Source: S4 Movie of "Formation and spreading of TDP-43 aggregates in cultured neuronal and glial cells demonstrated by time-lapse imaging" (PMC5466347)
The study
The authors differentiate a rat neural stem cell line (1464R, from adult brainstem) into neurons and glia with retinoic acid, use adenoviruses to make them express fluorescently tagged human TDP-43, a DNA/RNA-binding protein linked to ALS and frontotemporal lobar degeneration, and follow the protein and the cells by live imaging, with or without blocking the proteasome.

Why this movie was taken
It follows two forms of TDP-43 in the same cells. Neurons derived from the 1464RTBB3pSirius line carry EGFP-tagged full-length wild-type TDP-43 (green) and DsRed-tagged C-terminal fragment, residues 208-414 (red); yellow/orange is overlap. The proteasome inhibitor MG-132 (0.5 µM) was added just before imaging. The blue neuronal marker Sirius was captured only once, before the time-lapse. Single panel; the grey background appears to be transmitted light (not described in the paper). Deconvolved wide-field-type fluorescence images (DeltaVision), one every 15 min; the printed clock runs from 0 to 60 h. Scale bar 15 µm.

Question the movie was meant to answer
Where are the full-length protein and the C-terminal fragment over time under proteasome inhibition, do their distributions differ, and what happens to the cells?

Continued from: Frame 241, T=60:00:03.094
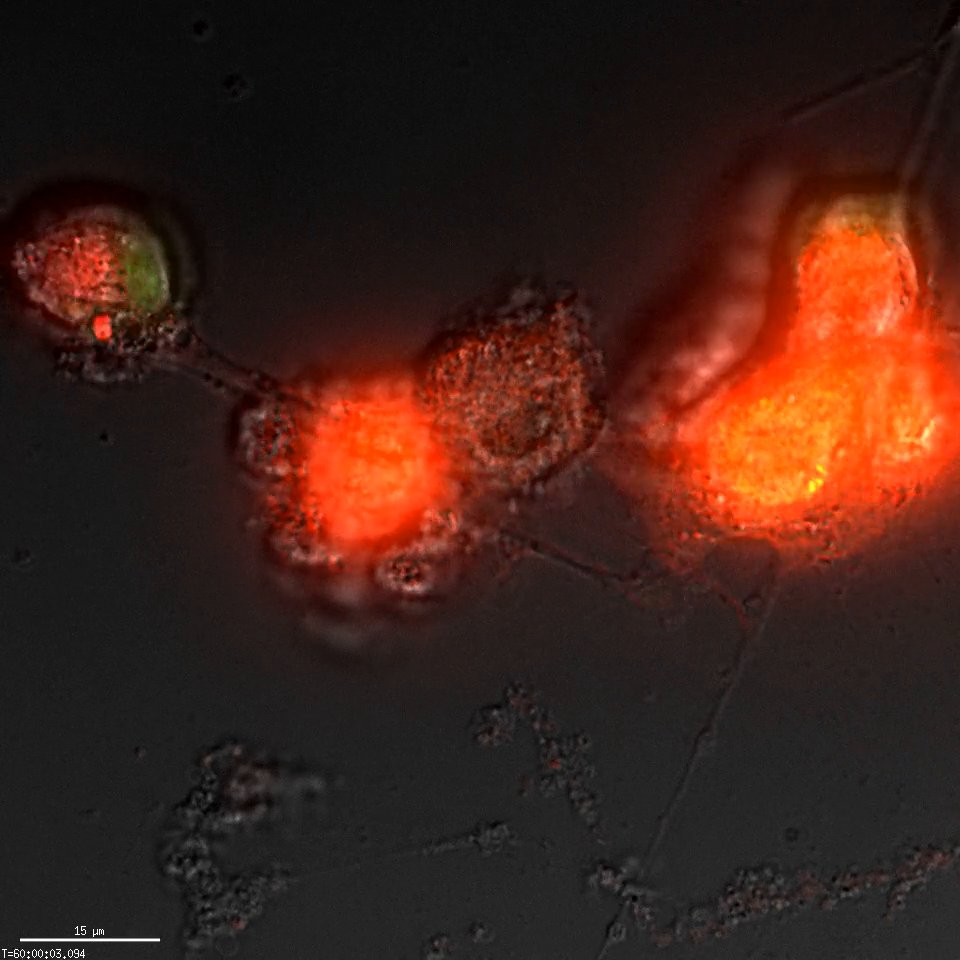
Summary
Full-length TDP-43 is normally held mostly in the nucleus. The 208-414 fragment, which lacks the nuclear localization signal, stays in the cytoplasm, where its level depends on synthesis and clearance. At 0 h the neuron keeps the two apart. Under MG-132 its fragment rises about threefold by 6 h, clumps from about 10 h and nearly fills the soma by 21:15; display saturation then hides whether inclusions form. Full-length protein begins to collect in the cytoplasm at about 11-13 h and increases steadily afterward, while the distinct nuclear area shrinks to streaks by 28 h and fades by 37:45. The neuron probably dies at about 39:15-39:45, losing over a third of its EGFP in half an hour but keeping most DsRed. The neighbour, which shows full-length protein in its nucleus from about 15-16 h, appears to die sooner, at about 34:00-34:15, after blebbing. Neurites detach and fragment around them. Other expressing cells survive, and a cluster still crawls and pulls on the neighbour's corpse at 60 h.

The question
The movie answers partly. It clearly shows different starting distributions (0 h): full-length protein nuclear, fragment cytoplasmic. In the neuron the fragment accumulates and cytoplasmic EGFP rises faster than bleed-through would (13 to 21 h), so some full-length protein probably does collect there; saturation, haze and nuclear collapse leave later mislocalization and co-aggregation unproven. Overlap is not inevitable: the crescent nucleus (53:15) and the late-arriving cell (60 h) keep the forms apart, as does a treated cell in a companion movie with swapped tags until its death, while another cell here keeps a nucleus-sized overlap zone. Two followed cells appear to die (about 34 h and 39:30; both are corpses at 42:45), while others remain active. There is no untreated control in this movie. In companion movies with both forms tagged with DsRed, an untreated field stays mostly nuclear for 58 h and a treated field fills many cytoplasms, which fits a drug effect on accumulation. Yet one strongly expressing untreated cell also died, at about 27 h, so expression or imaging may contribute to death.

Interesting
1. Both dying cells lose full-length protein but keep fragment. The companion cell with swapped tags does the same, losing nearly all nuclear full-length protein around 26-27 h while its fragment stays. EGFP quenching therefore cannot be the general cause; soluble full-length protein probably leaks out while the fragment stays insoluble. I am fairly confident, with three cells. A membrane-impermeant dye and detergent extraction would test it.

2. The lower-load neighbour dies before the heavily loaded neuron. Fragment load alone may not set survival time; cell type or drug sensitivity may matter more. Confidence is low, with two cells. Tracking many identified cells, with and without MG-132 and with tag-only viruses, would test whether load predicts death.

3. Heavily loaded cluster cells extend, attach and pull from about 44 to 60 h, using a corpse as anchor. Some cells may tolerate the fragment, or these may be glia. I am fairly confident of the active motility, unsure of the cell type. Neuronal and glial markers, an actin reporter and myosin inhibition would test this.

